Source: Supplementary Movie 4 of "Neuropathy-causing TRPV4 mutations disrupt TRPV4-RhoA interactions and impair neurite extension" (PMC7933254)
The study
The authors study how TRPV4, a calcium-permeable cation channel of the cell surface, and the small GTPase RhoA, a regulator of the cytoskeleton, affect each other, and how disease mutations in TRPV4 alter this.

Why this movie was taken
It films RhoA activity and actin together while the channel is stimulated. The cells are a human HEK293-derived line (T-Rex-TRPV4 WT) induced with tetracycline to express wild-type TRPV4-FLAG, and transfected with a RhoA biosensor and LifeAct-mCherry. They were kept in a TRPV4 blocker (HC067), which was removed for the experiment; the TRPV4 agonist GSK101 (100 nM) was added at time 0. Live confocal imaging, x63 objective. Left: normalized FRET (NFRET, FRET signal divided by donor intensity) in false colour, higher when RhoA is active (GTP-bound); no colour key is printed, presumably blue is low and red to white high. Middle: biosensor distribution (mVenus, grey). Right: LifeAct-mCherry, labelling actin (red). One frame every 10 s; printed clock (min:s) 00:00 to 09:50. No scale bar in the frames.

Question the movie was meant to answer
Do RhoA activity, the actin cytoskeleton and cell shape change after the agonist is added, and if so when, where and how?

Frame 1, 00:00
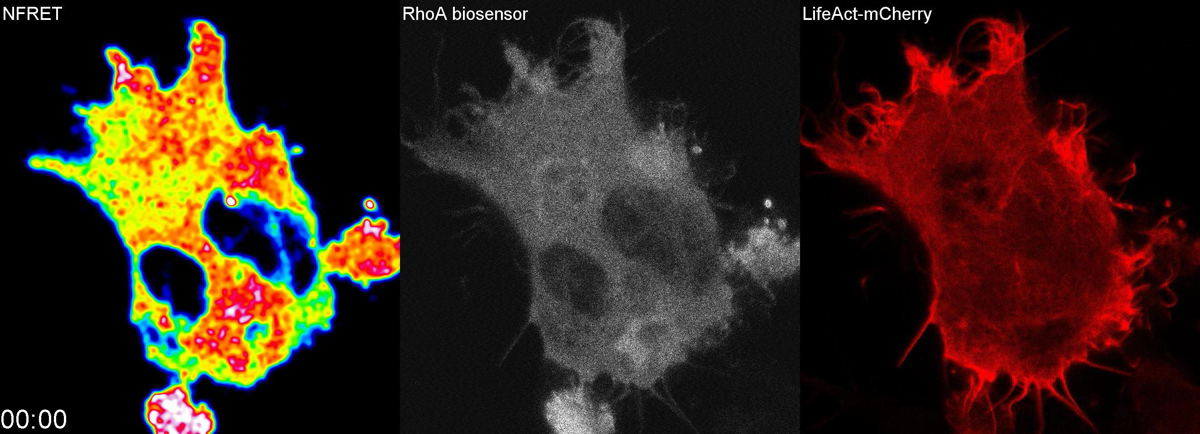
The system is a human HEK293-derived cell making wild-type TRPV4, a plasma-membrane channel that admits calcium when open. RhoA beneath that membrane switches between GDP-bound (inactive) and GTP-bound (active) forms. From other work, active RhoA drives formins to build actin filaments and ROCK to engage myosin II, so the cortex contracts, and calcium entry can promote RhoA activation. GSK101 now opens the channel, testing whether that signal reaches RhoA, actin and cell shape.

At time zero the cell is spread and adherent. LifeAct marks an actin-rich rim with curled ruffles on its broad protrusions and thin spikes, filopodia or retraction fibres, elsewhere along the edge. The interior holds a fine meshwork with few thick stress fibres, suggesting modest contractile tension. The biosensor fills the cytoplasm and is sparser in two nuclei, so this is either a binucleate cell or two closely joined cells. NFRET is already intermediate to high across the cytoplasm, with patches of higher signal in some protrusions and near the nuclei, so some RhoA is probably active before the drug has had time to act. The near-blank nuclei contain little sensor and say little about RhoA there. This patchy state is the baseline for later changes.

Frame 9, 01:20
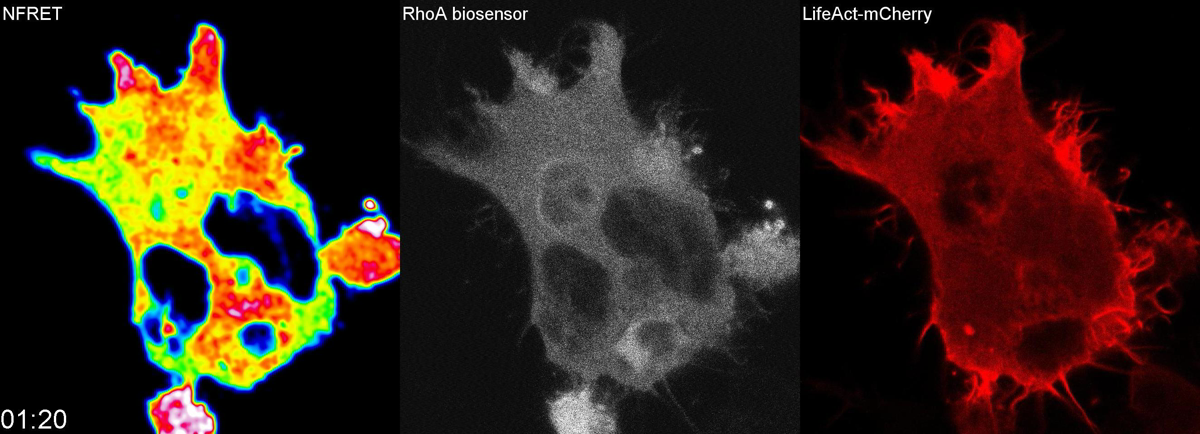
RhoA has not risen across the cell in the first 80 seconds after agonist. NFRET instead eases down modestly in the flank, the right shoulder and the cytoplasm below the nuclei, while the two upper protrusions stay high. The hottest small patches also fade, but part of that comes from the NFRET map, which looks averaged over neighbouring time points and is grainiest in its first frames. TRPV4 has probably begun to admit calcium, but no calcium reporter is present, so a lag between channel opening and RhoA activation remains a guess.

The actin cortex keeps its spiky rim, and the cell stays spread without clear contraction. Some loops and ruffles on the left flank thin out as its edge becomes slightly more concave, probably small local retraction. Mostly within 30 seconds, the fine interior meshwork fades and rounded actin-poor areas become clearer. These could be vacuoles or other organelles. Since the biosensor outlines also sharpen, a focal shift away from the basal actin could explain this, and part of the NFRET decline, without filament disassembly.

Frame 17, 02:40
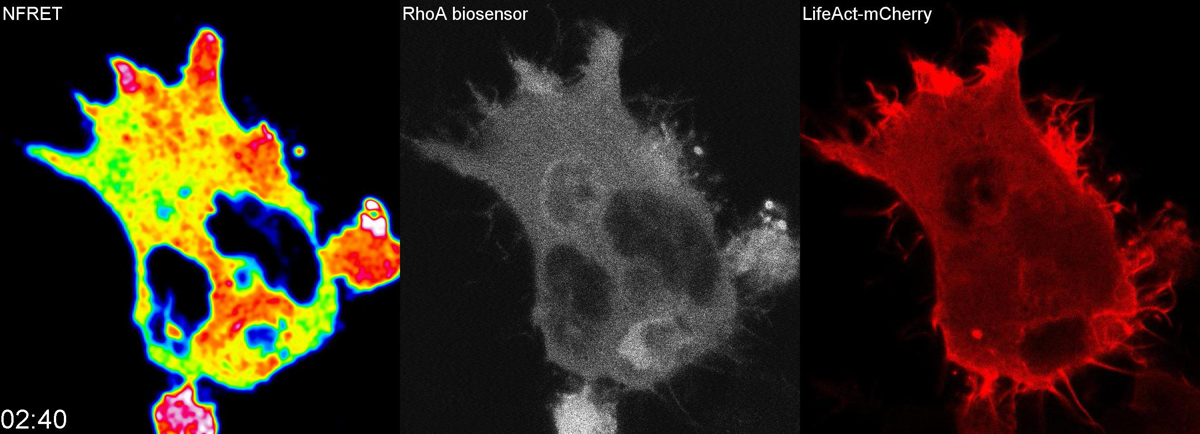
RhoA still shows no cell-wide activation nearly three minutes after the agonist. The most active-looking pool, in the cytoplasm between and below the nuclei, instead shrinks step by step: its strongest NFRET patch breaks up and becomes a small remnant. The neighbour below loses much of its top-of-scale NFRET as well, whereas the right-hand neighbour and the two upper protrusions of the main cell hold theirs. Some internal RhoA may therefore be returning to its GDP-bound form while the protrusive cortex holds its active pool. The biosensor's mVenus stays equally bright, which makes acceptor bleaching an unlikely cause, but focal drift could still contribute.

The cell remains spread and anchored, with its long left protrusion still in place. LifeAct shows actin remodelling mainly at the edge: it strengthens in the upper right protrusion and along the left one, and curled and spiky projections on the right and lower margins change shape while the left flank stays smooth. There are no new stress fibres, blebs or rounding, so any TRPV4-triggered calcium entry has not yet produced visible global contraction.

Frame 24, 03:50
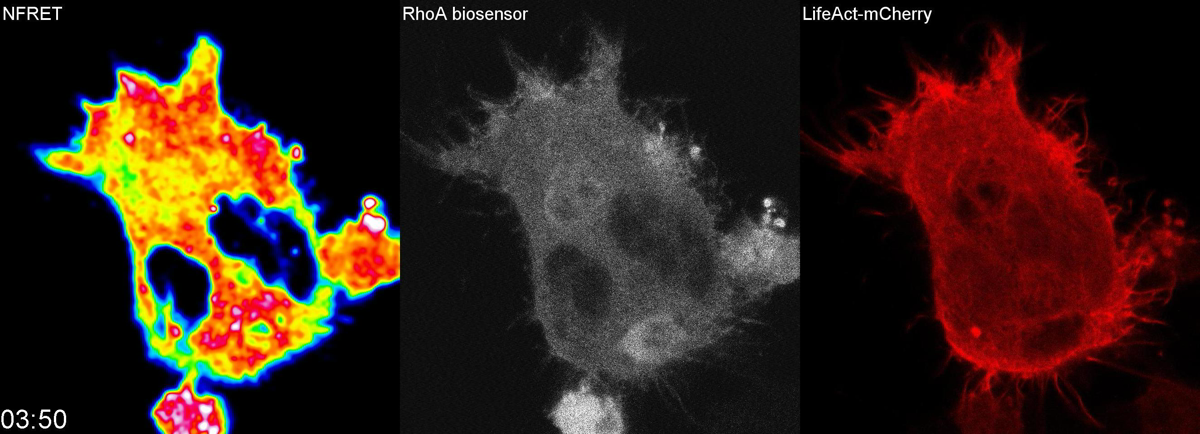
RhoA activation now rises across much of the cytoplasm, ending the lag after agonist. NFRET starts climbing at about 03:00-03:20, then spreads through the upper cytoplasm and most strongly below the nuclei, where the earlier pool had shrunk. This reversal argues against bleaching as the sole cause of that decline. The biosensor itself dims by about a tenth, which could inflate the ratio, but the right-hand neighbour shows no comparable rise.

Actin reorganises almost in step. From about 03:10 LifeAct strengthens inside the cell, by about half in the upper cytoplasm and much less over and between the nuclei, and it gathers along the lower cortex. Dense actin in the protrusions thins shortly afterwards, fastest after 03:40. The NFRET map looks averaged over about a minute, so it cannot show whether RhoA or actin moves first. A cortical boundary now separates the body from its protrusions; the left one shortens, leaving spiky extensions that are probably retraction fibres. RhoA-ROCK-driven myosin tension probably begins to pull the edge inward. The interior actin could also reflect calcium-stimulated INF2, a formin that builds actin on the endoplasmic reticulum in other cells while cortical actin falls (PMC5140269), so RhoA need not drive it all.

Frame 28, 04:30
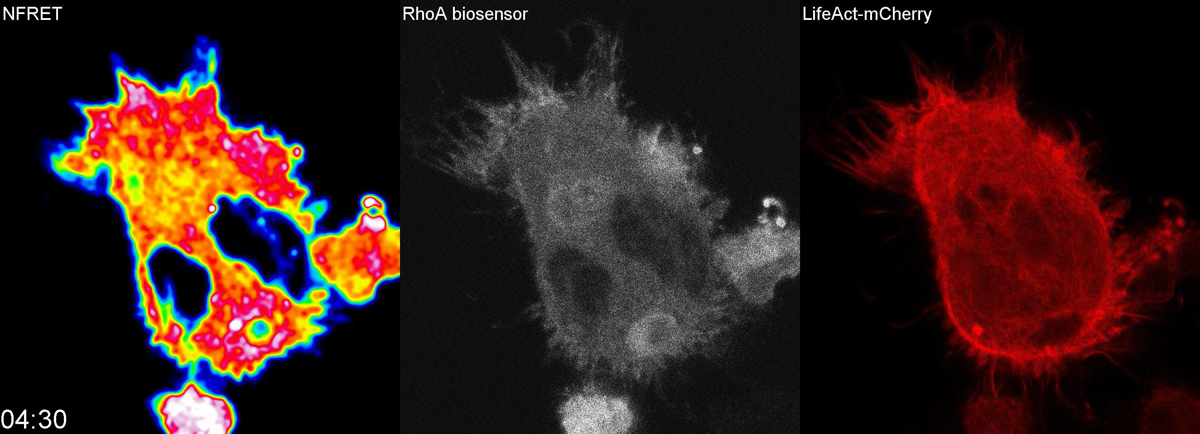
RhoA activation keeps building while the cell body draws into a more compact, smoothly bounded shape, as expected if RhoA-ROCK is tensing cortical myosin. NFRET climbs steadily through the upper cytoplasm, with the highest signal behind the upper margin, along the right shoulder and below the nuclei. The neighbour below also rises strongly, so the response is not confined to this cell. The right-hand neighbour's NFRET still changes little, yet from about 04:00 it pushes out a broad, smooth lobe filled with dimmer biosensor, probably a large bleb.

The main cell's cortical actin boundary sharpens along the upper left flank and lower edge. Beyond it, the left protrusion and the upper right one lose their dense actin, the latter mostly by 04:00-04:10, leaving splayed strands that also carry biosensor. Their persistence while the body withdraws favours retraction fibres still anchored to the substrate over new filopodia. NFRET falls in the upper right strands, although so little sensor remains there that RhoA inactivation cannot be inferred. Interior LifeAct still rises, but more slowly. A few thin, oblique actin bundles cross the region of the right nucleus, perhaps fine stress fibres, though no thick ones form. From about 04:20 small rounded bulges, probably early blebs, appear on the right edge.

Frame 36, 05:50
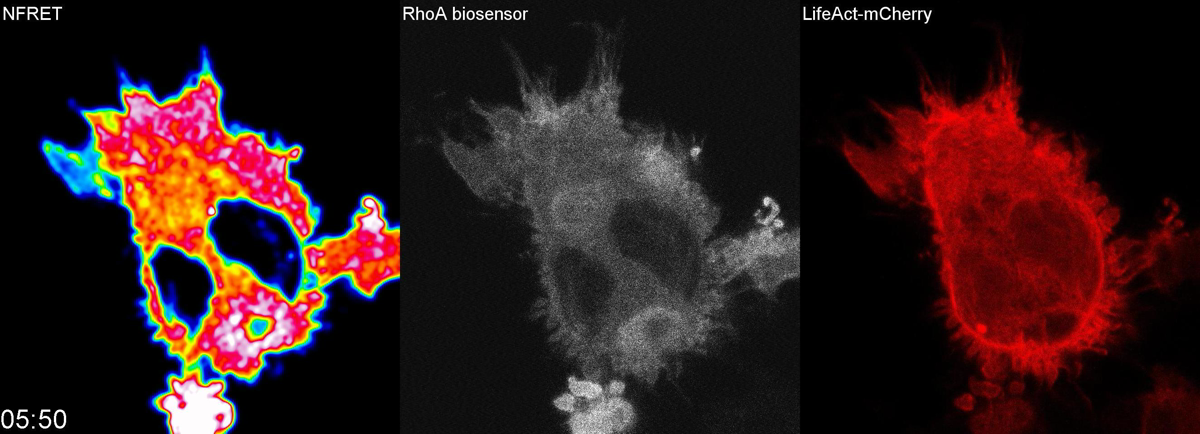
RhoA activation now reaches the right-hand neighbour too: its NFRET, flat at first, climbs clearly after about 05:00 and its body narrows, so it cannot serve as a stable control. Its lobe gains a thin LifeAct rim at about 04:40-05:00, as expected if a cortex reassembles beneath bleb membrane. In the main cell, NFRET rises further behind the upper margin, down the right shoulder and below the nuclei, while the cytoplasm above the nuclei gains little, leaving active RhoA strongest towards the periphery.

The neighbour below begins to bleb at about 04:40 and carries several rounded, sensor-filled blebs by 05:00, consistent with myosin-driven pressure pushing membrane off a weakened cortex. The main cell shows only small, blunt bulges along its right and lower edges, probably weak blebs, outside a still continuous actin cortex.

On the left, the splayed strands fill in as a smooth-edged sheet from about 05:00, with diffuse LifeAct. Its NFRET is low despite appreciable biosensor, so RhoA is probably less active there. The sheet could be a flat bleb or a new lamella spreading between retraction fibres.

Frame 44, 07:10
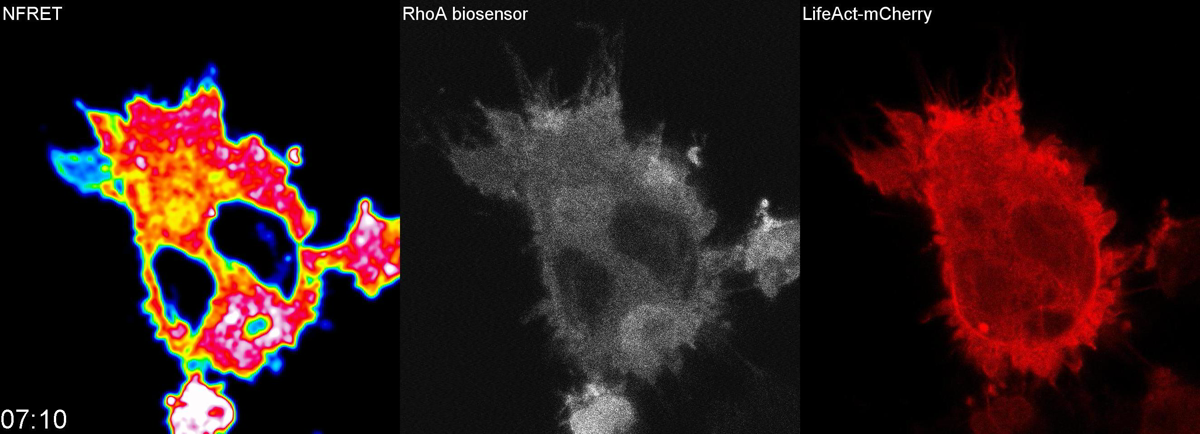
RhoA activity in the main cell has passed its peak and begins to ease, though it stays well above the pre-rise level. NFRET slips gradually from about 06:10-06:20 behind the upper margin and above the nuclei, while the right shoulder and the pool below the nuclei hold until about 06:40 before following. Inactivation by GAPs or fading calcium entry could explain this. The biosensor's mVenus stays equally bright, which argues against acceptor bleaching, and the right-hand neighbour's NFRET climbs until about 06:40 as its body pulls back, leaving a narrow bridge.

The main cell's contraction slows to a few per cent of its area. Its cortical actin belt becomes less distinct, especially along the upper left flank, while LifeAct strengthens modestly in the lower fringe and the left sheet. The upper strands do not share this: they keep thinning and losing LifeAct. Actin is probably re-populating part of the margin as tension relaxes, although a focal shift could contribute.

The neighbour below retracts its blebs: they shrink to compact, LifeAct-rich knobs by 06:20-06:30, and few remain by 07:10. This fits actin and myosin reassembling beneath bleb membrane, and its NFRET remains near the top of the scale.

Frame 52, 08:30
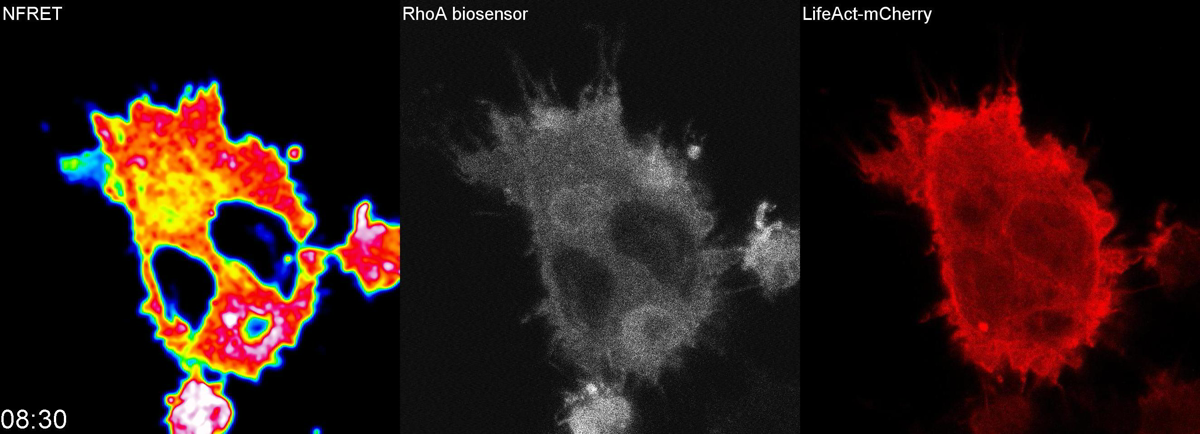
RhoA activity keeps declining in the main cell, slowly and without a sharp step, while the cell body stays compact. NFRET falls by similar small fractions above the nuclei, behind the upper margin, along the right shoulder and below the nuclei, so the uneven pattern is kept: the pool below the nuclei is still the strongest. The right-hand neighbour, which had been at its own peak, now eases too, and the lower one slips slightly from the top of the scale. Inactivation by GAPs remains plausible. Every cell drifting down together could also suggest bleaching; steady mVenus argues against loss of the acceptor, but the donor channel is not shown.

Lower RhoA activity has not brought re-spreading. The left sheet thins and loses biosensor, leaving spiky strands, which favours incomplete withdrawal over an advancing lamella. LifeAct's cortical belt fades further along the lower right as the fringe outside it fills in, while small rounded bulges, probably weak blebs, persist along the right edge. A LifeAct rim stands out around the right nucleus; this could be perinuclear actin or a focal shift, since a rounded structure above the nuclei also becomes clearer. The right-hand neighbour's bridge thins to a thread by about 07:50, and the knobbed projection it already carried straightens into a finger.

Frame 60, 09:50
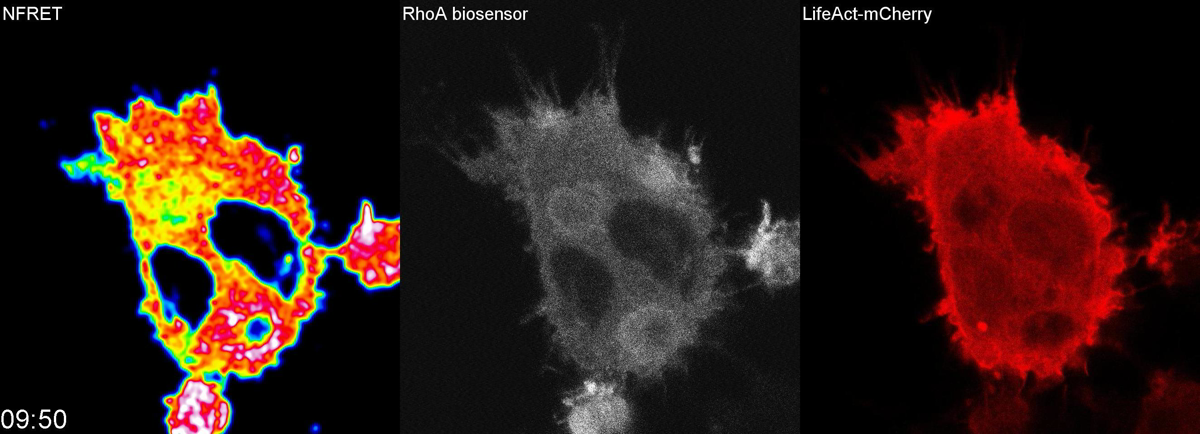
RhoA activity now levels off unevenly, and the cell stays contracted to the end, its footprint about a quarter smaller than at the start. NFRET keeps falling slowly above the nuclei, behind the upper margin and below the nuclei, although the last pool remains strong; the right shoulder roughly holds. The lower neighbour slips further from the top of the scale. The finer mottling in the final frames does not show new RhoA patches, because the averaged NFRET map becomes grainier at the end of the series. The lowest patch overlies the rounded, actin-poor structure that sharpens in the biosensor image, so an organelle or vacuole entering focus may explain part of that local fall, rather than RhoA inactivation.

LifeAct inside the cell stays well above its starting level, and the rim around the right nucleus persists, less distinct against the brighter cytoplasm, so a focal shift alone is a less likely explanation for the interior actin. Along the right edge one rounded bulge collapses into small folds, probably a weak bleb withdrawing, while another persists. The left sheet narrows further to low-NFRET strands, and the body does not re-spread. Probably the remaining RhoA–ROCK–myosin tension, or slow rebuilding of adhesions, keeps it compact. The right-hand neighbour's projection narrows but remains high in NFRET.

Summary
TRPV4 admits calcium when opened by GSK101; from other work, calcium can activate RhoA and ROCK (PMC11548655), and active RhoA drives actin assembly and, through ROCK, myosin contraction. At 00:00 the cell is spread, with actin-rich protrusions and some RhoA apparently active already. For about three minutes NFRET drifts down in the interior while the upper protrusions stay high, and the cell keeps its overall shape. From about 03:00-03:20 NFRET rises through the cytoplasm. Almost together, actin leaves the protrusions and strengthens in the interior, most in the upper cytoplasm, and along the cortex. By 04:30 the body has drawn inward, leaving strands that are probably retraction fibres. The right-hand neighbour pushes out a bleb-like lobe from about 04:00, before its NFRET rises; the lower neighbour blebs from about 04:40. NFRET in the main cell eases from about 06:10-06:20, the cortical belt blurs and actin returns to a fringe outside it. By 09:50 the cell is still compact, about a quarter smaller in outline, with uneven NFRET and raised interior actin. Calcium and myosin were not imaged, so those links are inferred.

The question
Partly answered. All three change after agonist, following a lag. NFRET rises from about 03:00-03:20, strongest behind the upper margin, along the right shoulder and below the nuclei, then partly declines. Actin shifts from protrusions to the interior and cortex from about 03:10, a few thin bundles that may be stress fibres appear, and protrusions retract as the body compacts. Comparing 02:40 with 04:30 shows this best; 07:10 and 09:50 show partial recovery of NFRET and marginal actin without re-spreading. The NFRET map looks averaged over about a minute, so whether RhoA or actin moves first is unresolved. The cause is not shown either: there is no vehicle, channel-blocker or RhoA-inhibitor control here, few cells are seen, and focus may affect local NFRET. A companion movie of mutant-channel cells from the same study shows calcium rising before NFRET, which fits calcium upstream of RhoA.

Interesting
1. Actin moves inward and stays: LifeAct in the upper cytoplasm rises by about three quarters by 06:00 and has fallen only slightly by 09:50, although a marginal fringe returns (07:10). The biosensor dims there, so cell thickening alone does not explain it. The start resembles the calcium-driven, INF2-dependent actin reset, but that reverses within about two minutes and follows calcium's duration (PMC5140269). Lasting calcium or RhoA activity could prolong it here; INF2's role is a guess. INF2 knockout with calcium imaging, compared with RhoA inhibition, would separate the pathways.

2. Contraction outlasts peak NFRET: the body stays compact at 09:50 although RhoA activity has eased. Residual RhoA activity, stable myosin or lost adhesions could hold it. I am confident of the shape, less so of the inactivation: mVenus is steady, but the donor is not shown. Adding a ROCK inhibitor after the peak while imaging myosin and paxillin would test this.

3. Cells respond at different times and in different ways: the lower neighbour raises NFRET and blebs, while the right-hand one bulges first and raises NFRET about a minute later. Channel level or cortex strength may differ. The timing is moderately certain, but three cells are few. Measuring TRPV4 level, calcium and NFRET in many single cells would tell.

